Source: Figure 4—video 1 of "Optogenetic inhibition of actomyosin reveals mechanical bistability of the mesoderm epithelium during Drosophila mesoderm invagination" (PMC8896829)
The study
The authors built Opto-Rho1DN, a light-controlled tool meant to inhibit Rho1, and so actomyosin contractility, in living Drosophila embryos. Blue light recruits CRY2-Rho1DN (dominant-negative Rho1) from the cytoplasm to CIBN at the plasma membrane. They ask when contractility is needed as the ventral mesoderm folds inward into a furrow.

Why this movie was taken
Embryos were stimulated at different stages of ventral furrow formation. Three columns are labelled Early, Mid and Late Group, one embryo each; a column can be blank. Views are multiphoton cross-sections, ventral side up. Top row: Sqh-mCherry (myosin light chain) plus CRY2-Rho1DN-mCherry. Bottom row: Sqh-GFP (myosin) plus CIBNpm-GFP (plasma membrane). "Post" means after stimulation. Before it, only mCherry is imaged (1040 nm, which does not activate the tool). Stimulation was 458 nm light on the whole embryo for 12 s, repeated about every 200 s. Stacks took about 34 s. The printed clock is min:s; no scale bar is visible in the frames supplied.

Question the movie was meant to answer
How do the ventral tissue and its myosin signal behave after stimulation at different stages of furrow formation?

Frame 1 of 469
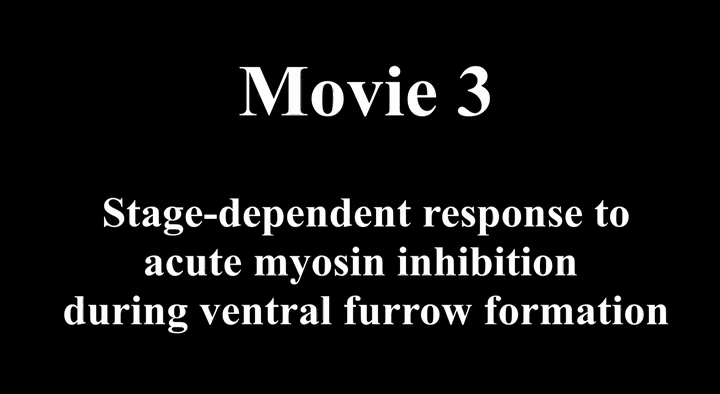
The presumptive mesoderm of the early Drosophila embryo is a ventral band of tall columnar cells in a single-layered epithelium around the yolk. In work on normal embryos, Twist and Snail switch on apical signalling through Fog and T48, and RhoGEF2 then activates Rho1. Rho1 drives Rho kinase to phosphorylate the myosin light chain (Sqh) and formins to build actin, so an apical actomyosin network contracts. The cells constrict apically and lengthen along the apical-basal axis, then shorten as the furrow folds inward, carrying the mesoderm inside the embryo.

Opto-Rho1DN lets this pathway be cut at a chosen moment. Light brings dominant-negative Rho1 to the membrane, where it probably ties up the GEFs that would activate endogenous Rho1; myosin should then lose its apical support within a minute or so. Stimulating at different stages asks whether the tissue still needs active contraction to hold its shape and keep folding, or whether other forces, such as compression from neighbouring ectoderm or stored elastic stress, can take over.

No embryo is visible yet: this frame is a title card announcing a stage-dependent response to acute myosin inhibition, so it gives no evidence about the tissue's state.

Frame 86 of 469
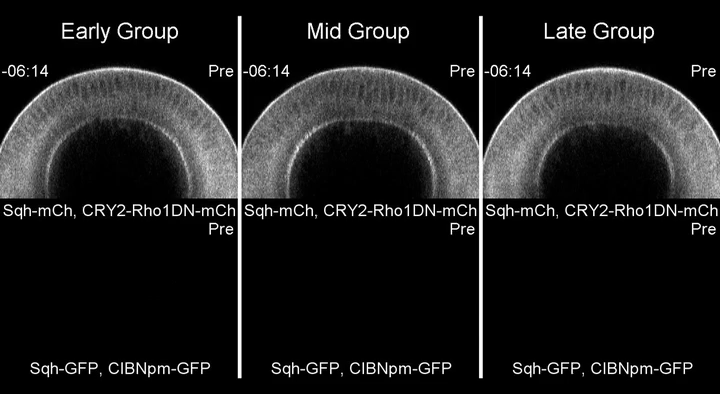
The ventral epithelium in all three embryos is still at its starting point: at −06:14, before stimulation, the cells form a smoothly curved single layer around the dark yolk, with no furrow or flattening. Their tall, closely packed nuclei stand out as dark ovals, mainly because Sqh-mCherry is excluded from them; CRY2-Rho1DN probably enters nuclei and so lowers the contrast. The diffuse haze, without lateral cell outlines, fits CRY2-Rho1DN still being unrecruited, so endogenous Rho1 signalling should be intact.

Sqh most likely accounts for the bright line at the cells' basal ends, where in normal embryos actomyosin rings close the cell bases during cellularization. This line is fainter beneath the ventral midline than on the flanks, consistent with the basal myosin loss known to accompany mesoderm specification. The outer rim is continuous around the embryo, with no obvious ventral peak, so it does not yet show mesoderm-specific apical myosin; vitelline membrane signal may contribute. The three embryos thus begin alike.

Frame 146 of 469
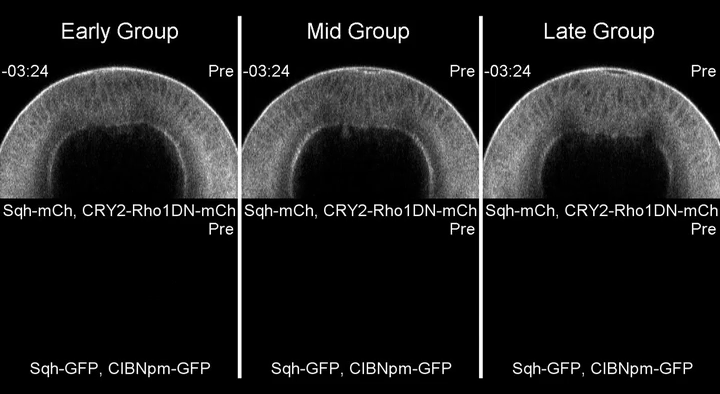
The mesoderm has begun its lengthening phase, and the Late embryo leads. Its ventral cells now reach about a fifth deeper into the yolk, their basal margin flattening and then pushing inward as the basal line there thins to a ragged edge. The midline nuclei now lie at deeper, uneven levels. Apical constriction probably drives this: with volume roughly conserved, a shrinking apex pushes cytoplasm and nuclei basally, while loss of basal myosin leaves the cell bases free to yield.

Apically, a thin dark gap has opened at the ventral midline in the Late embryo, with a fainter one and bright specks in the Mid. The apical surface is starting to flatten away from the vitelline membrane, and the specks may be Sqh, though no strong apical myosin band is resolved. The outer line stays put above the gap, supporting a vitelline contribution. The Early embryo shows only slight basal flattening. Contractility is still intact, so these differences reflect stage, not inhibition.

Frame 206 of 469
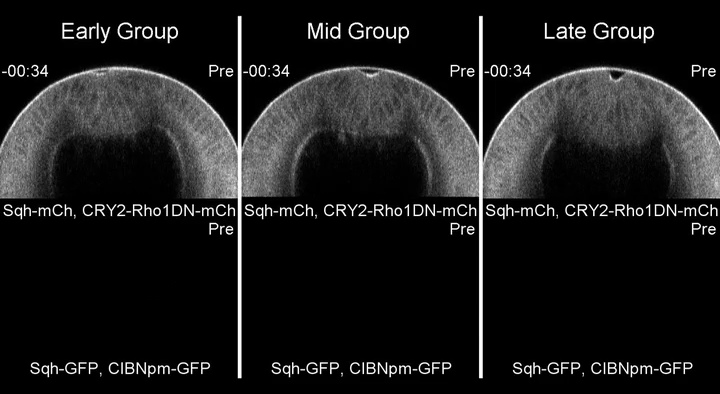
Apical myosin is now visibly bending the mesoderm, and the three embryos approach stimulation at distinct steps of one process. In the Late embryo, the thin midline gap has become a narrow cup with a bright floor; the Mid has a shallower, bright-lined dent, and the Early only slight flattening with specks. Because this line has left the outer rim, it most likely marks apical Sqh, supporting the earlier reading of the specks.

The cells are still lengthening. The Early embryo's bases push into the yolk while its apices barely sink; in the Late embryo, the bases seem to descend somewhat more than the apices and now bulge as a rounded mass. Streaks fanning from the cup suggest wedge-shaped cells, as constriction drives cytoplasm basally. The basal myosin line persists on the flanks but has faded beneath the mesoderm, probably leaving its bases free to expand. Rapid shortening has not clearly begun, even in the Late embryo.

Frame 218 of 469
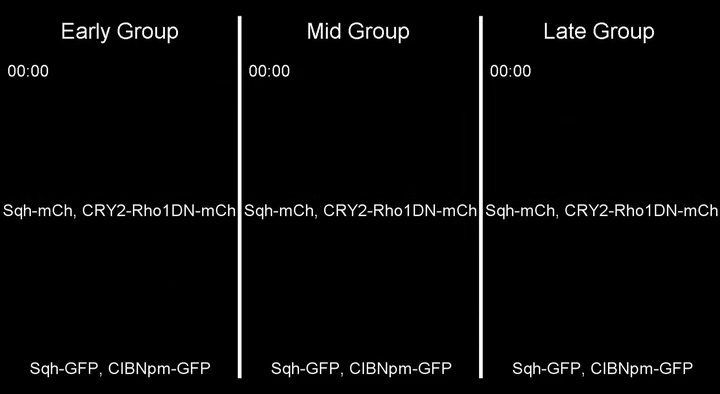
The experiment reaches its switch point here: at 00:00 every panel is blank, probably because the embryos are being stimulated rather than imaged, so nothing can be read about the tissue or its myosin. The last view, 34 s earlier, remains the reference: slight apical flattening in the Early embryo, a shallow dent in the Mid and a narrow cup in the Late.

In other systems, blue light makes CRY2 bind CIBN within seconds, so Rho1DN is probably now moving from the cytoplasm to the plasma membrane. Rho1 activation should then fall, and phosphatase should strip phosphate from Sqh faster than Rho kinase restores it, dismantling the apical network.

The next views can separate two possibilities. If active tension alone holds the bend, the apices should spring back outward; if other forces already favour folding, the furrow should hold or deepen without apical myosin.

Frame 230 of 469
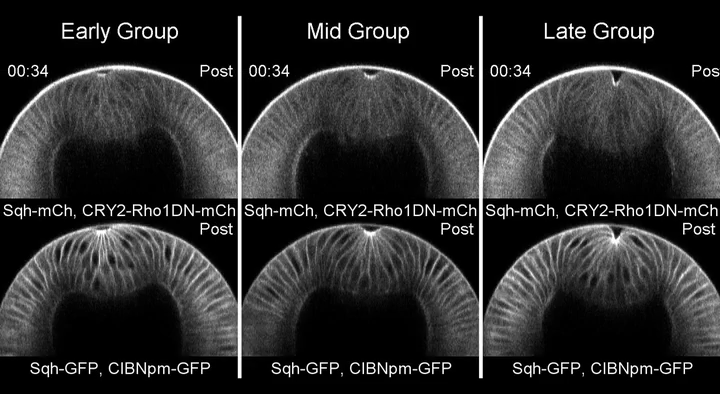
The tool has engaged within 34 s of stimulation, but the tissue has not recoiled; over the minute spanning the light pulse it has gone on bending a little. CRY2-Rho1DN has moved to the plasma membrane: in all three embryos, the mCherry haze now carries lateral cell outlines matching those marked by CIBNpm-GFP. Rho1 inhibition has therefore probably begun.

The bend is now a small dent in the Early embryo, a shallow cup in the Mid and a narrow V-shaped notch in the Late, each slightly deeper than in the last view before the pulse, and the cell bases also sit slightly deeper. Part of this advance may predate the light. The bright floors suggest that some apical Sqh remains, since phosphatase and network disassembly probably lag behind recruitment. However, both channels now also label membrane, and crowded constricted apices would look bright even with less myosin.

CIBNpm-GFP confirms the wedge shapes inferred earlier: midline cells pinch together apically and fan toward broader bases, while neighbouring cells lean toward them. The tissue thus enters inhibition with its geometry intact; whether it holds without contractility is still unanswered.

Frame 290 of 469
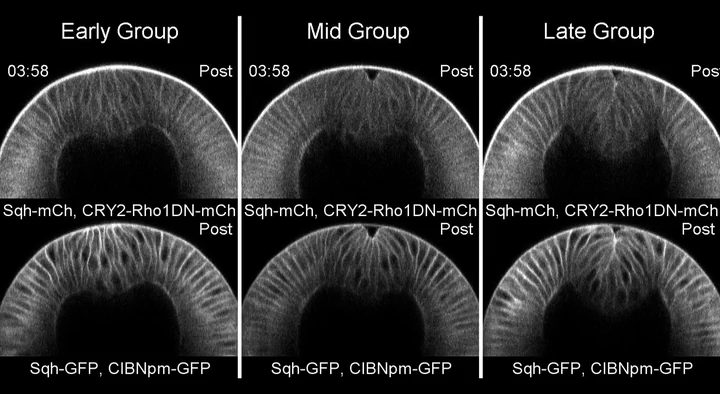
Losing contractility now has different consequences depending on stage. The bright apical floor fades in all three embryos within about two minutes, fitting dispersal of Sqh as Rho kinase input drops; in a companion recording of Sqh without labelled membrane, apical myosin clears within about a minute, so the later brightness here is probably mostly crowded membrane.

The Early embryo relaxes: its dent vanishes by about 02:16, its midline cells lose their tight apical convergence and spread back under the vitelline membrane, and their bases withdraw slightly from the yolk. At this stage, myosin tension was evidently holding the apices constricted against elastic resistance. The Mid embryo does not spring back. Its cup sharpens into a V-shaped notch that deepens by roughly half between 00:34 and 02:16, even as the floor fades, and then holds, with cells still fanned beneath it. Residual myosin or a force from outside the mesoderm could account for this last deepening.

The Late embryo keeps folding: its notch deepens and narrows to a slit, then the flanking cells meet across the midline, leaving a small gap above a seam. The convergence point stays below the surface and the basal bulge pushes slightly deeper, so this looks like furrow closure rather than recoil. Compression from the surrounding ectoderm could drive it, but one cross-section cannot identify that force.

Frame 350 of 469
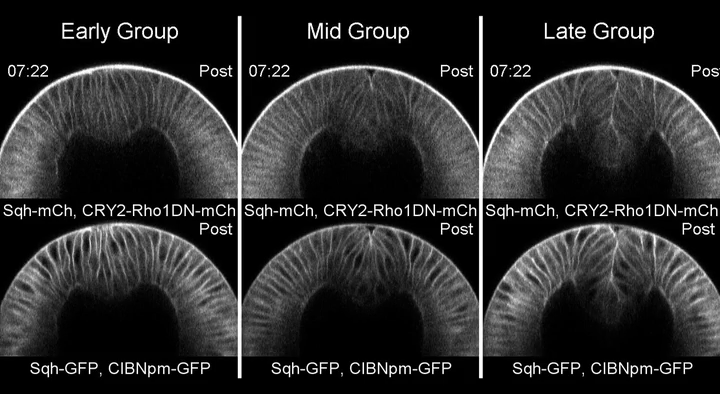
The Late embryo invaginates with Rho1 inhibited, entering the shortening phase. Its apical convergence point sinks to roughly mid-depth, leaving a lengthening seam lined by inward-curving flanking cells. The bulge's base descends much less, so the central cells must be shortening apical-basally. Membrane outlines persist in the CRY2-Rho1DN channel and no strong apical Sqh band returns, so renewed apical constriction is an unlikely driver. Compression from the ectoderm, perhaps with elastic recoil of the stretched cells, is more plausible, though neither is measured here.

The Mid embryo was paused rather than stalled: its notch depth changes little until 06:14, then the notch narrows to a slit above a short seam by 07:22, while its base has edged deeper into the yolk. It probably sits near a tipping point, with enough prior bending for folding to resume.

The Early embryo stays unfolded, its cells becoming straighter and more parallel. Whatever passive force acts on it has so far not folded it from this flatter shape, which fits the idea that myosin must first carry the tissue past a threshold, although a slower response cannot be excluded.

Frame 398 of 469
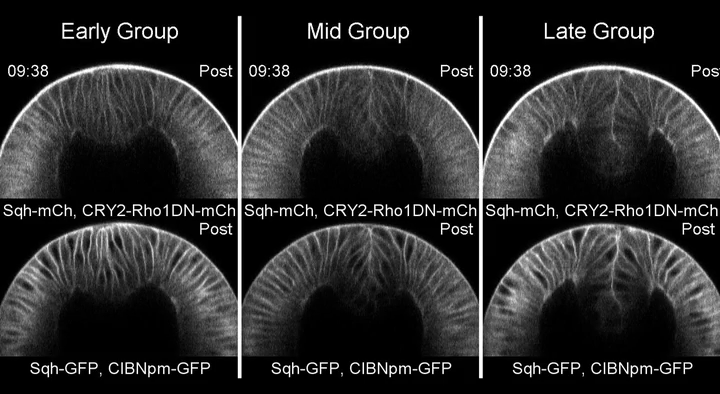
The folding program now runs to near completion in the Late embryo and has clearly restarted in the Mid, both without obvious recovery of apical Sqh. CRY2-Rho1DN still outlines the membranes as clearly as before, so Rho1 inhibition has probably been sustained by the repeated stimulation.

In the Late embryo, the seam steadily lengthens until its deep end passes the level of the flanking ectoderm's basal edge. The internalized cells turn nearly horizontal on either side of it, and the gap at the surface almost closes. The bulge's base sinks less than the seam's tip, so the central cells are still shortening.

The Mid embryo's remaining notch seals by about 08:30, then its seam extends inward with cells splaying from it like a feather, while its base moves only a little. It thus repeats the Late embryo's sequence with a delay, supporting the tipping-point reading.

The Early embryo still has no furrow and remains thick, with slightly wavy lateral membranes, but it is not quite static: its midline apices begin to draw away very slightly from the vitelline membrane and its bases edge deeper. That may hint at in-plane compression or at weak contractility, but the movie does not measure force.

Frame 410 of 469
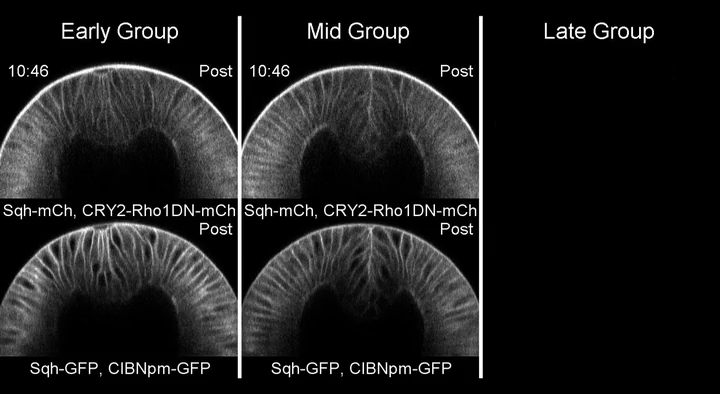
The Mid embryo keeps internalizing its mesoderm more than ten minutes after stimulation. Its midline seam is more distinct and reaches slightly deeper, and the cells beside it slope away in a clearer chevron, their dark nuclei lined up on either side. The bulge's base edges only a little further into the yolk, so cell rotation and shortening probably contribute more than further lengthening. CRY2-Rho1DN still outlines membranes and no apical Sqh band returns, which again favours a force other than renewed apical constriction.

The Early embryo still has no furrow. A few narrow midline cells now crowd together beneath a faintly flattened apical surface, and their bases bulge slightly more. This could be weak residual or recovering contractility, or in-plane squeezing by neighbours; the change is too small to decide.

The Late column is blank, probably because that recording ended, so its furrow cannot be followed further.

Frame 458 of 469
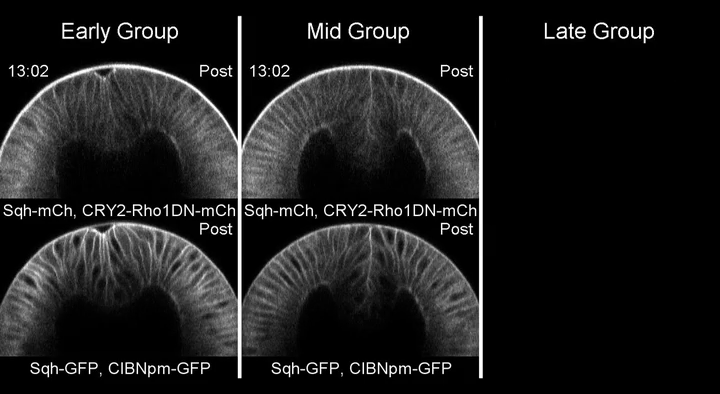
The Early embryo is now bending again: the faint midline flattening has deepened over two minutes into a small V-shaped notch, at least as deep as the dent it had when stimulated. Its midline cells converge tightly on the notch floor and fan toward broader bases, which also push a little deeper into the yolk, restoring the wedge shape lost after stimulation. The floor is fairly bright in the Sqh-GFP channel, so some apical Sqh may have returned. Crowded membranes carrying CIBNpm-GFP and CRY2-Rho1DN could look the same, however.

The CRY2–CIB pair takes about five minutes to release by half in the dark (PMC6006163), longer than the interval between light pulses, and CRY2-Rho1DN outlines the membranes no less clearly than before. A general loss of recruitment is therefore unlikely, although Rho1 could escape inhibition in other ways. In-plane compression slowly buckling the tissue remains possible. What the movie shows is a relaxation and a long delay, not permanent failure.

The Mid embryo's mesoderm keeps moving inward without recoil: its seam reaches further in, its base pushes visibly deeper into the yolk, and the flanking cells still slope away from it. Its invagination is thus stable and still advancing, while the Early notch remains far shallower.

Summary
The mesoderm folds because Rho1-driven apical myosin constricts its ventral cells, which lengthen and later shorten as they move inside. Before stimulation, all three embryos progressed from a smooth epithelium (−06:14) to different degrees of bending (−00:34): slight apical flattening (Early), a shallow dent (Mid) and a narrow cup with a deep basal bulge (Late). By 00:34, CRY2-Rho1DN outlined the lateral membranes, so the tool was engaged, yet the bends remained and were slightly deeper. The bright apical floors then faded within about two minutes, fitting myosin loss, and fates diverged. The Early embryo relaxed, lost its dent by about 02:16 and drew its cell bases back slightly. The Mid embryo's notch deepened by roughly half until about 02:16, held until 06:14, then closed into a seam. The Late embryo continued without obvious pause, its seam passing the level of the ectoderm's basal edge by 09:38 as its central cells shortened. At 13:02 the Mid mesoderm was still moving inward, while the Early embryo had formed a new notch at least as deep as its original dent.

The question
The tissue's response depends on stage. Stimulated early, it springs back; stimulated mid-way, it deepens briefly, pauses for about four minutes and then folds; stimulated late, it keeps folding (frames 206 and 230 against 290, 350 and 398). Apical contractility is thus apparently needed to hold early constriction, but becomes dispensable once the tissue has bent far enough. The movie answers the tissue part clearly for these three embryos, but the myosin part only partly: the apical signal fades, and a companion recording without labelled membrane shows apical Sqh clearing within about a minute, yet here both channels also label membrane, so residual or returning Sqh cannot be excluded. One embryo per group, no unstimulated control and the Early embryo's renewed notch (frame 458) limit generality. The force that finishes folding is not shown.

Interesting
1. The Early embryo bends again after about ten minutes, although CRY2-Rho1DN outlines its membranes as clearly as before. Release takes about five minutes by half in the dark (PMC6006163), so escape between pulses looks unlikely; other routes to contractility, or compression buckling the tissue, remain. The bending is clear; its cause is uncertain. Image a myosin reporter in a channel free of membrane label, and see whether more frequent light pulses prevent the notch.

2. The flanking ectoderm changes shape differently between embryos. Between 00:34 and 09:38, its basal edge withdraws slightly from the yolk in the Late embryo, so it thins there, while in the Early and Mid embryos it thickens slightly over the first minutes. Other work reports that lateral ectoderm shortens apical-basally even when mesoderm invagination is blocked, which could compress the mesoderm (PMC9081377). These shifts are small and the view covers only part of the ectoderm, so my confidence is low. Track ectodermal cells further dorsally, and laser-cut the flanking ectoderm during Late-stage inhibition to see whether folding stops.

3. The basal line on the flanks fades steadily, with much of the loss before stimulation and no clear step at the light pulse. In other embryos, basal myosin falls about threefold in the ectoderm during normal furrow formation (PMC6276876), so this need not be an effect of the tool. Whether whole-embryo stimulation adds to the loss is unknown. Quantify basal Sqh in stimulated and unstimulated embryos, and compare mesoderm-only with whole-embryo stimulation.

